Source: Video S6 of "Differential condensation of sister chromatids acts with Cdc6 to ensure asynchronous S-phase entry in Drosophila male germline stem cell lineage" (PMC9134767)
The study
The authors follow pre-existing (old) and newly made (new) histone H3 through the cell cycle in male germline stem cells (GSCs) of adult Drosophila testes, and study what their behaviour means for the cell cycle.

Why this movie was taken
It is the live counterpart of fixed-cell imaging, without cell-cycle arrest. Testes were dissected from males carrying a nanos-Gal4-driven, heat-shock-switchable dual-colour H3 transgene and filmed by spinning disc confocal (63x, 29°C). Old H3 is tagged with eGFP (green), new H3 with mCherry (red). Left: merge; middle: old H3 (grey); right: new H3 (grey). Yellow asterisk: hub (the niche). Orange and other coloured dashed outlines are the authors' annotation, not explained. 10 frames; the magenta clock runs from -35 to 10, presumably minutes; what time zero marks is not stated. Length of the orange scale bar is not stated.

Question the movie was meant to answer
How are old and new H3 signals distributed in a GSC over time, and how do the two patterns compare?

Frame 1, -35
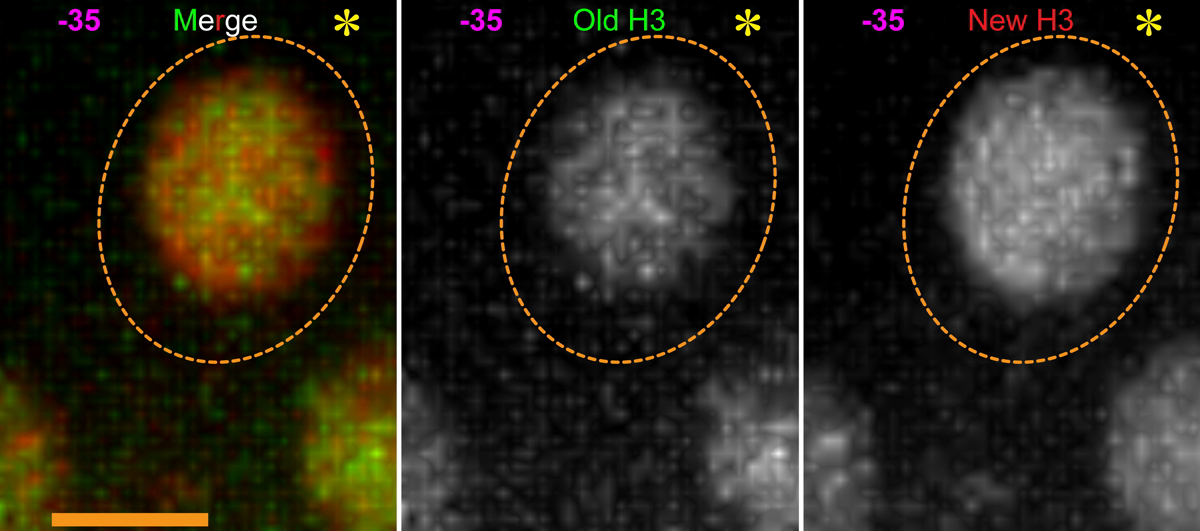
A male germline stem cell sits against the hub, the somatic niche whose signals keep it a stem cell. It normally divides asymmetrically: the daughter touching the hub stays a stem cell, while the other becomes a gonialblast and goes on to differentiate. The two daughters inherit the same DNA, but earlier fixed-cell work in this lineage found that old H3 goes preferentially to the stem cell and new H3 to the gonialblast. Here heat shock switches the germline transgene from H3-eGFP to H3-mCherry, so eGFP reports histones made before the switch and mCherry those made after. The movie can test, in one living cell, whether the two populations behave differently at division, but new H3 can report chromatin only if the cell has passed through a complete S phase since the switch [PMC9640340].

The cell is in interphase, probably the long G2 typical of these stem cells: its nucleus is large and rounded, with no condensed chromosomes. It already carries both histones, so new H3 has accumulated since the switch, though a filled nucleus does not show how much of it is in nucleosomes. New H3 fills the nucleus fairly evenly, whereas old H3 is dimmer and patchier, with a few brighter spots, leaving parts of the nuclear edge relatively richer in new H3. That could reflect different chromatin domains, but weak, noisy eGFP signal could also produce the patchiness. Neighbouring nuclei, probably also germline, carry both markers too.

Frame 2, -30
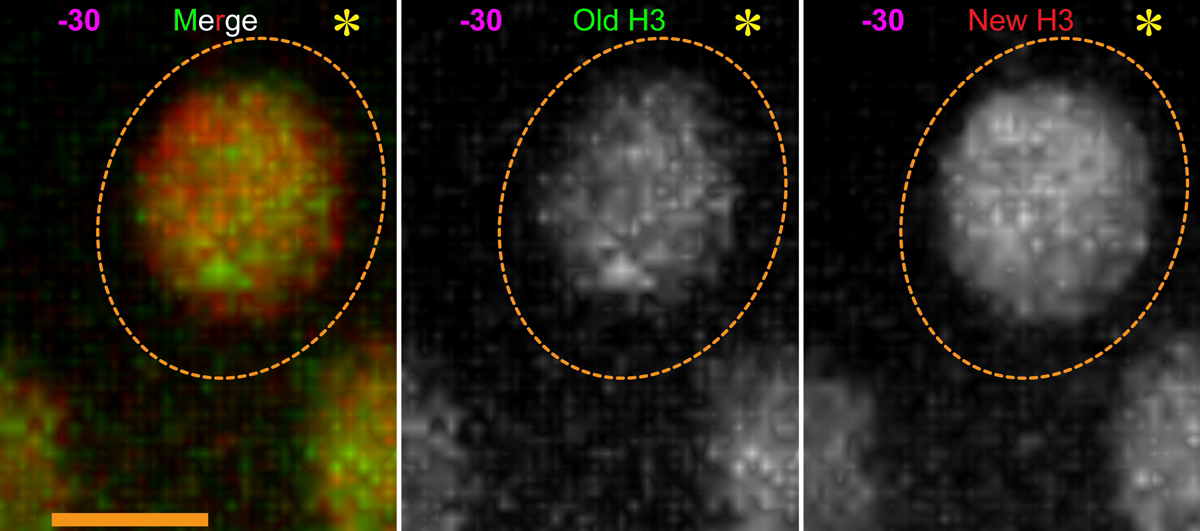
The stem cell is still in interphase, with a rounded nucleus and no condensed chromosomes. Its old H3 is about as uneven overall as before, but the brightest of it is now a compact patch near the nuclear edge on the side away from the hub. New H3 shows no matching peak there and still fills the nucleus fairly evenly. The patch rises to nearly twice the typical nuclear old-H3 level, somewhat above the spots five minutes ago, so noise alone explains it less easily, though not by much.

Nucleosomal H3 turns over slowly outside replication, so a local gain more likely reflects chromatin moving or compacting than old histone relocating. It could be a heterochromatic cluster or an early sign of condensation, though nothing here marks either. Compaction alone should concentrate both histones, so the missing new H3 peak hints at a region rich in old H3, provided new H3 is in chromatin at all. The nucleus may also have turned or shifted in focus, and one time point cannot show that the patch lasts.

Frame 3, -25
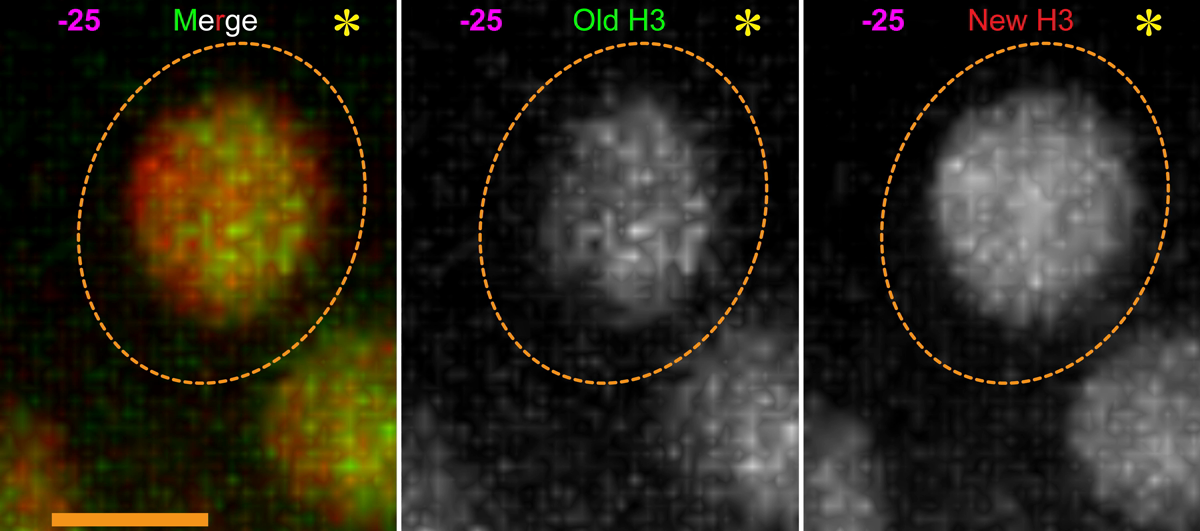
The stem cell remains in interphase, with a rounded nucleus and no condensed chromosomes, but its old H3 has become lopsided. New H3 still reaches the rim all round, while old H3 falls short of it most on one flank, to the side of the line toward the hub. Old H3 occupies about four fifths of the new-H3 area, as it did five minutes ago, so the two histones do not overlap less overall; what is new is that old H3 on that flank is about a quarter weaker than on the opposite one.

The compact old-H3 patch has not lasted: only small scattered peaks remain, so it was probably chromatin passing through focus or noise, not the start of condensation as I suggested.

One possibility is that this part of the nucleus carries proportionally more new H3, perhaps including histone not yet in nucleosomes. The dimmer eGFP would also fade into background first where the nucleus thins at its edge. The lopsidedness is harder to explain that way, though a tilt or slight movement between the two exposures could contribute.

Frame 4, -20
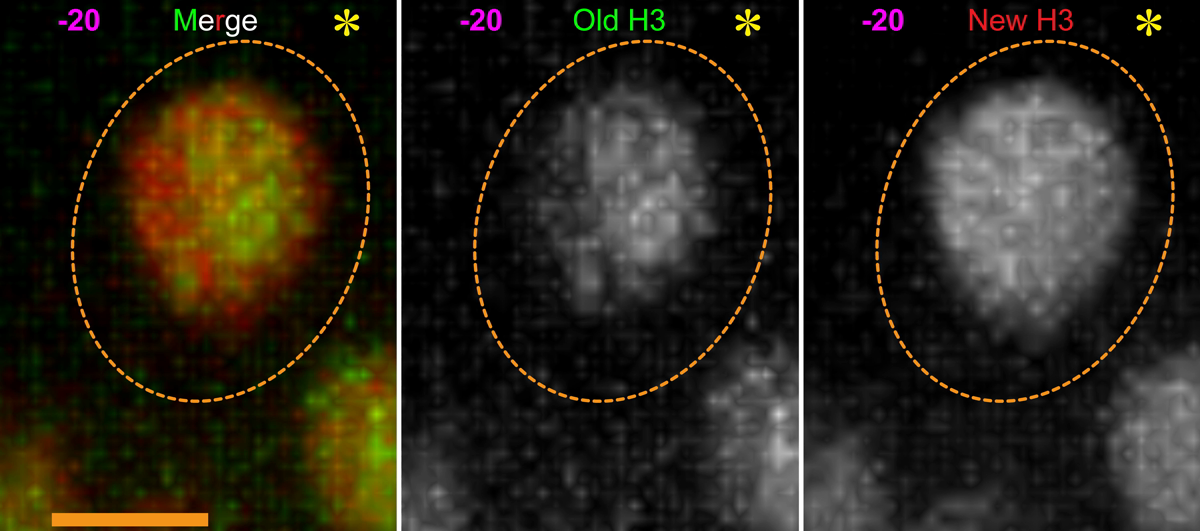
The stem cell is still in interphase, probably late G2, since its new H3 remains nearly uniform with no separate chromosomes. Its old H3, however, now looks coarser: most lies in one broad interior mass, with a narrower strip set apart by a dim gap. New H3 fills that gap, so it is not simply a space without chromatin or soluble histone.

The margin relatively rich in new H3 persists on the same flank, to the side of the line toward the hub, and is now slightly broader, about a tenth of the nuclear width. Old H3 has also become somewhat stronger in the hub-facing half. That strengthens the case for a nucleus with regions of different old-to-new ratio, perhaps because chromatin carrying more of each histone occupies different territories, or because soluble new H3 fills places where old-H3 chromatin is sparse. Old-H3 domains might also be starting to gather ahead of mitosis, but the weak eGFP makes clumps look more distinct than they are.

The nucleus is also slightly longer and more tapered at its end away from the hub, where new H3 outreaches old H3. The nucleus may be deforming or turning, or a different level may be in focus.

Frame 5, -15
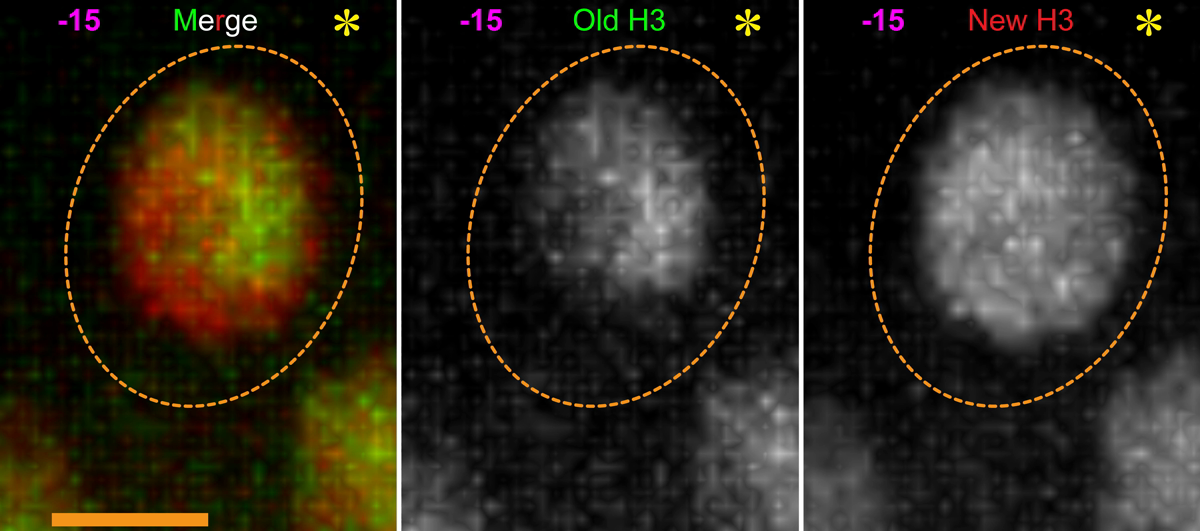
The stem cell's old and new H3 now occupy more clearly different parts of a still-interphase nucleus. Old H3 is concentrated on the flank toward the hub, where it is about 1.7 times as strong as in the far half, and the separate strip seen five minutes ago is gone. New H3 still fills the whole nucleus evenly, so a broad crescent rich in new H3 wraps the flank and end facing away from the hub. New H3 stays bright at that far end while old H3 nearly vanishes over about a fifth of the nuclear length, so a thinning nuclear edge alone no longer explains the margin well. A shift between the two exposures is also unlikely to be the whole cause, because old H3 does not extend past new H3 on the hub side.

Chromatin richer in old H3 is probably being grouped within the nucleus, perhaps as sister chromatids with different histone content begin to resolve before mitosis. Soluble new H3 filling a region with little chromatin would look the same, and nuclear rotation could have brought an existing asymmetry into view. The nuclear section is about a tenth larger than five minutes ago and its taper has rounded out, so the taper was transient; swelling or a different focal level could explain the larger section. New H3 shows no sign of condensation.

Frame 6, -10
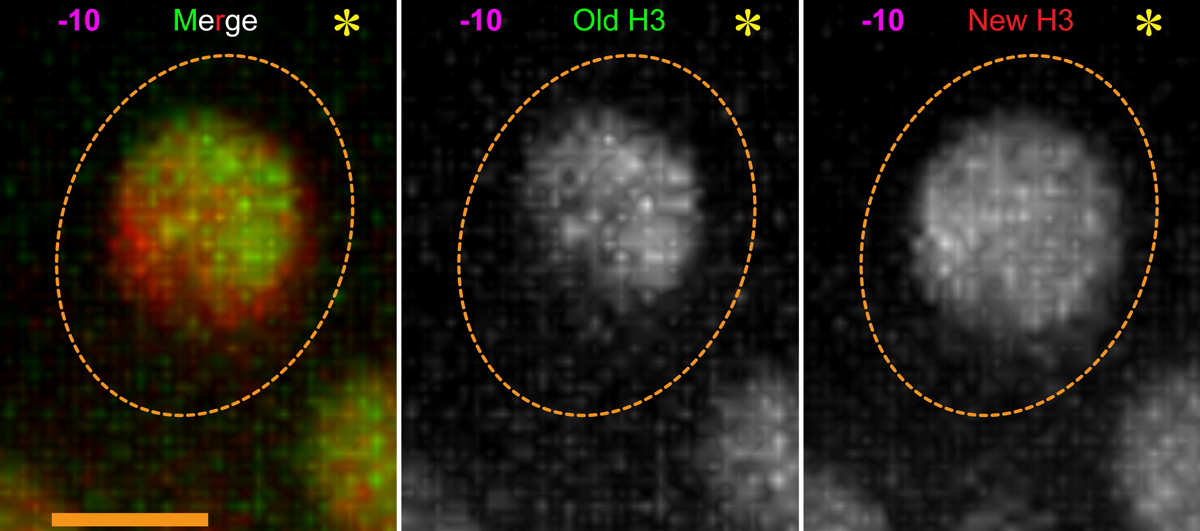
The stem cell keeps its two histone populations partly separated as the nucleus becomes compact. Old H3 still favours the hub-facing half about 1.7 to 1, and it again falls short of the far nuclear edge by about a fifth of the nuclear length, so the gradient of five minutes ago has lasted. An asymmetry held across two time points argues against a momentary change of focus or noise. Within its territory old H3 is now in coarse clumps, densest on the hub-side flank.

New H3 now shows a local peak of its own, the strongest so far, at the nuclear edge on the flank turned away from the hub, where old H3 is weak. Until now the mismatch came mostly from missing old H3, which weak eGFP could exaggerate; a new-H3 peak without an old-H3 partner better supports regions of different composition, though one small peak could be noise, and the peak could be soluble histone.

The nucleus has also become shorter and nearly circular, its section about 14% smaller. That could be early compaction before mitosis, but new H3 has not resolved into chromosomes and a different focal level could look the same, so the cell is at most approaching prophase.

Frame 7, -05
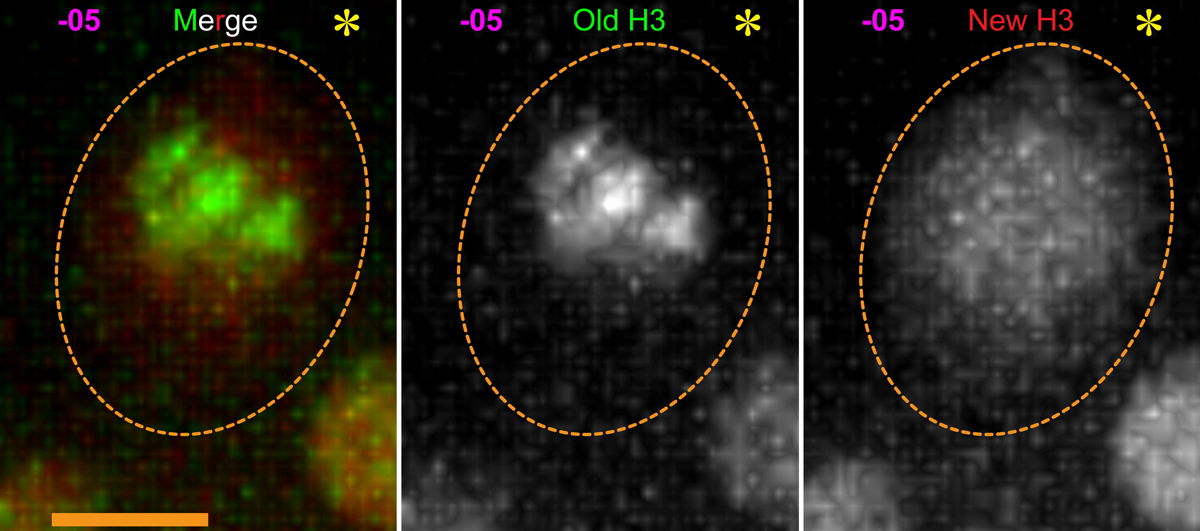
The stem cell has entered mitosis, and only its old H3 marks clearly condensing chromatin. Within five minutes old H3 has gathered from most of the nucleus into a few bright, connected clumps, as expected of prophase to prometaphase, so the rounding at -10 probably was a prelude to division.

New H3 does the opposite: it loses its sharp nuclear edge, dims and spreads through much of the cell, highest around the old nucleus and falling off outward, with no distinct peaks matching the clumps. Chromatin would not disperse this far, so much of this new H3 is probably unincorporated histone escaping as the nuclear envelope becomes permeable. Neighbouring nuclei keep bright, bounded new H3, so bleaching or lost focus is unlikely.

Canonical H3 is incorporated mainly in S phase, and most of these stem cells are in G2 at heat shock, so a full S phase is needed before new H3 can mark mitotic chromosomes [PMC9640340, PMC12993947]. This cell may therefore be in its first mitosis after the switch, with little new H3 in its chromatin; when it switched is not shown. If so, the earlier regions rich in new H3 were mostly soluble histone, not chromatin territories as I suggested. New H3-rich chromatin condensing later, hidden within this haze, remains possible.

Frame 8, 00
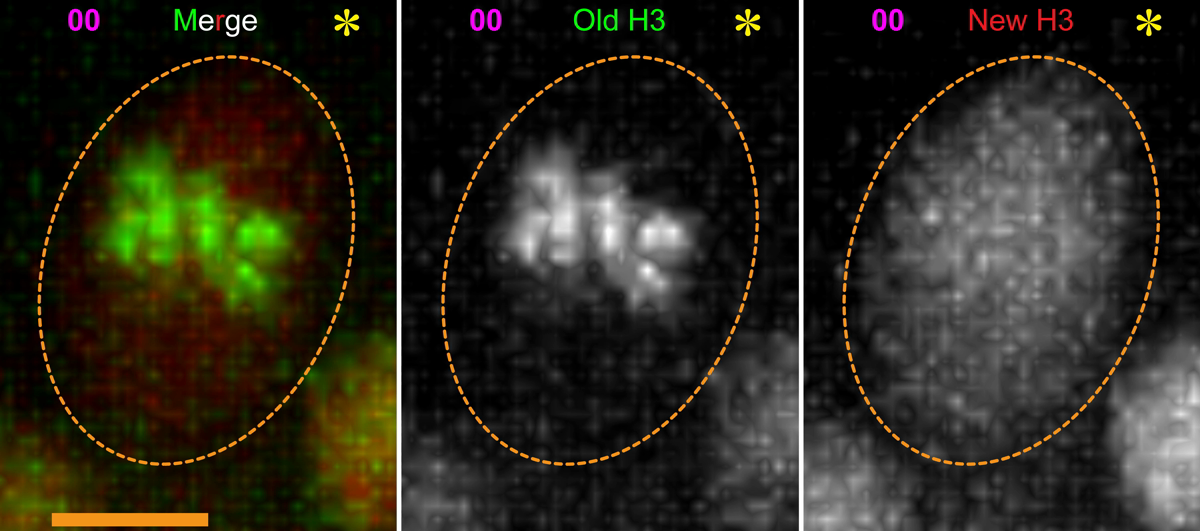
The stem cell has moved further into mitosis, probably late prometaphase or metaphase. Its old H3, massed in broad clumps five minutes ago, is now resolved into compact lumps, as expected of condensed chromosomes. They form a ragged band across the cell's short axis, so spindle microtubules, unlabelled here, are probably bringing them to a metaphase plate or holding them there. A spindle perpendicular to that band would point one pole roughly toward the hub, the orientation known to place one daughter in the niche.

New H3 has spread still further, reaching nearly the whole cell. It is only slightly brighter over the chromosomes than the surrounding haze would predict, and does not follow their lumps. That fits mostly soluble histone released into the cytoplasm, while the neighbouring nucleus keeps its new H3 bounded. In a companion movie of another dividing germ cell, new H3 instead sits tightly on the mitotic chromosomes with old H3, so the tagged new histone can label condensed chromatin when it has been incorporated; in this cell little of it seems to have been. The faint excess could be some new H3 on chromosomes, thicker cytoplasm at mid-cell or leak from the bright eGFP, so how new H3 is shared between sister chromatids cannot be read here.

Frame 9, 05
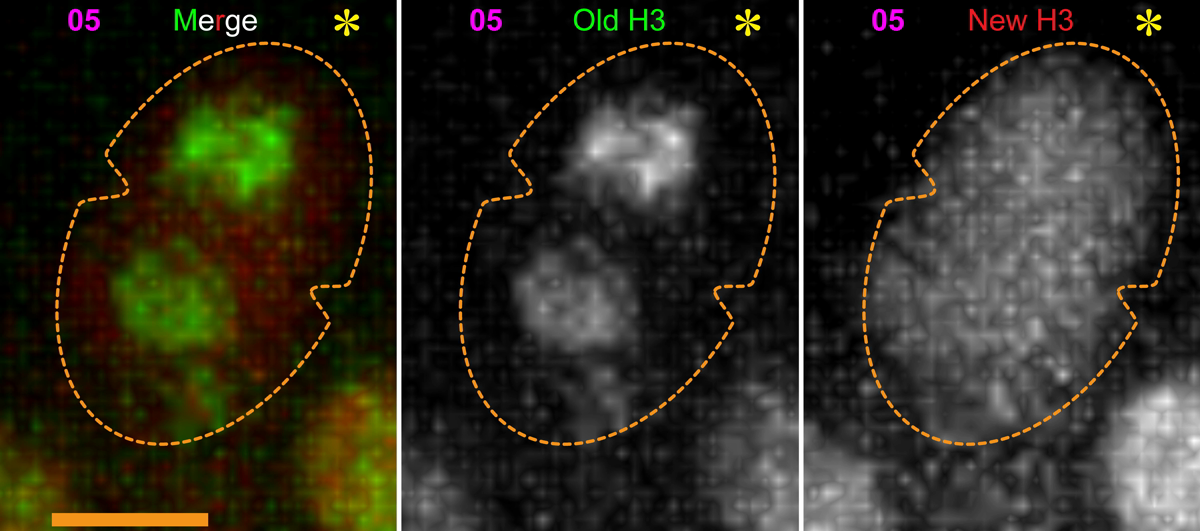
The stem cell has separated its sister chromatids, and its single band of chromosomes is now two sets of old H3, as in late anaphase or telophase. They separated along an axis pointing roughly toward the hub, supporting the spindle orientation inferred at 00. The outline's paired notches suggest a cleavage furrow, but new H3 still runs between the two halves, so cytokinesis looks incomplete.

The hub-side set, presumably the future stem cell's, has brighter, more irregular old H3, about 1.5 times the far set in this view; the far set is dimmer, rounder and more even. This matches the known bias of old H3 toward the stem cell, nearly twofold when whole nuclei are measured in many divisions [PMC10174566], but one view of one cell is not total inheritance. The far set may be decondensing sooner, turned differently or out of focus, and a faint separate patch of old H3 lies beyond it toward the far end of the cell. That patch may be more of the far set's chromatin or signal from a neighbour.

New H3 still fills the cell nearly evenly, at similar levels over both sets, so nuclear import has probably not yet recovered it, and its inheritance remains unreadable.

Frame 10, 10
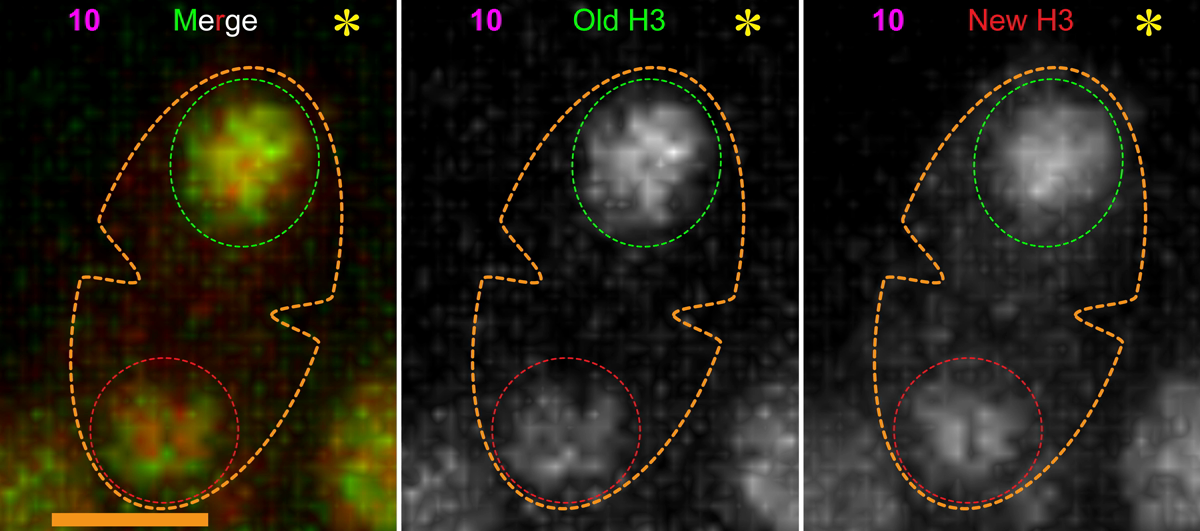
The two daughters are rebuilding interphase-like nuclei in telophase. New H3, spread through the whole cell five minutes ago, is now concentrated in two nuclei, with roughly a third of the nuclear level still between them, so nuclear envelopes have probably regained their barrier and are importing histone, though not yet completely. This supports soluble release at mitotic entry; clearing haze could also unmask new H3 on chromatin. A neighbouring nucleus also looks dimmer, so absolute intensities across time are unreliable, but the reversal within this cell is real.

The far set has moved well away while the hub-side set has stayed near the niche, so the distance between them has grown about 1.8-fold, probably by spindle elongation. The outline still shows a broad waist, so cytokinesis looks incomplete.

The hub-side nucleus is brighter for both histones, so depth or focus may dim the far one. The gap looks larger for old H3, about 1.7-fold against 1.4-fold, which would fit the published telophase bias, stronger for old than for new H3 [PMC10174566]. But once the new H3 left in the cytoplasm is discounted, the two gaps become nearly equal. Imported histone further confounds any reading of inheritance. The far nucleus is now patchy, weakening my suggestion that it decondenses sooner.

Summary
A male germline stem cell divides beside the hub so that one daughter can stay in the niche and the other can differentiate; here the histone switch separates older from newer H3 during that division. From -35 to -10 the cell is in interphase, probably G2. New H3 fills the nucleus, while old H3 is patchier, becomes lopsided from -25, and at -15 and -10 is concentrated toward the hub, leaving about a fifth of the nuclear length on the far side with little old H3.

Between -10 and -05 the cell enters mitosis. Old H3 gathers into condensing chromatin, while new H3 spreads into the cytoplasm, probably as unincorporated histone released when the nuclear envelope becomes permeable. At 00 old H3 marks a ragged band of chromosomes in a cell filled with new H3. By 05 two sets have separated along an axis pointing roughly toward the hub, and by 10 new H3 is concentrated in two nuclei, probably by import once the nuclear barrier is restored, with some still in the cytoplasm. Cytokinesis looks incomplete, and daughter fates are not shown.

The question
The movie answers partly. Old and new H3 overlap broadly but not completely in interphase (-35 to -10), with the clearest and lasting mismatch at -15 and -10. They diverge most at -05 and 00, when old H3 marks condensed chromosomes and new H3 is diffuse, at most slightly brighter over them. They overlap again in both daughter nuclei at 10, where the hub-side nucleus is brighter for both; whether more so for old H3 depends on how the leftover cytoplasmic new H3 is treated.

This is compatible with old-H3-rich chromatin condensing earlier. But new H3 does not appear clearly on chromosomes even at 00, when old H3 is fully condensed, whereas in a companion movie of another dividing germ cell it sits tightly on them. The simpler reading is that most new H3 here was not in nucleosomes, as expected if the switch fell after the last S phase [PMC9640340, PMC12993947]. Condensation timing and new-H3 inheritance therefore remain unresolved, in a single cell with weak eGFP.

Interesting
First, new H3 leaves the nucleus at mitosis and largely returns by 10. A large soluble pool, perhaps because the transgene is expressed outside S phase and the cell has not replicated since the switch, would explain this; I am fairly confident. Detergent pre-extraction, or photobleaching before mitosis, would measure the pool; an S-phase label given after the switch would show whether the cell had replicated, and endogenously tagged H3 would test the role of expression.

Second, old H3 is skewed toward the hub at -15 and -10, after a sideways skew at -25 and -20. It could mean chromatin is polarised relative to the niche, with soluble new H3 filling the rest of the nucleus. My confidence is low, because weak eGFP and rotation could contribute. Three-dimensional imaging of many cells with swapped tags, a DNA label, a lamin marker and a centrosome marker would test it.

Third, the hub-side nucleus is brighter for both histones at 10. It may import histone sooner or have denser chromatin; other work reports that both old and new H3 favour the stem-cell side at telophase, old more strongly [PMC10174566]. Depth could also explain it, so my confidence is low. Whole-nucleus measurements with a DNA label and a nuclear-import reporter would separate these.

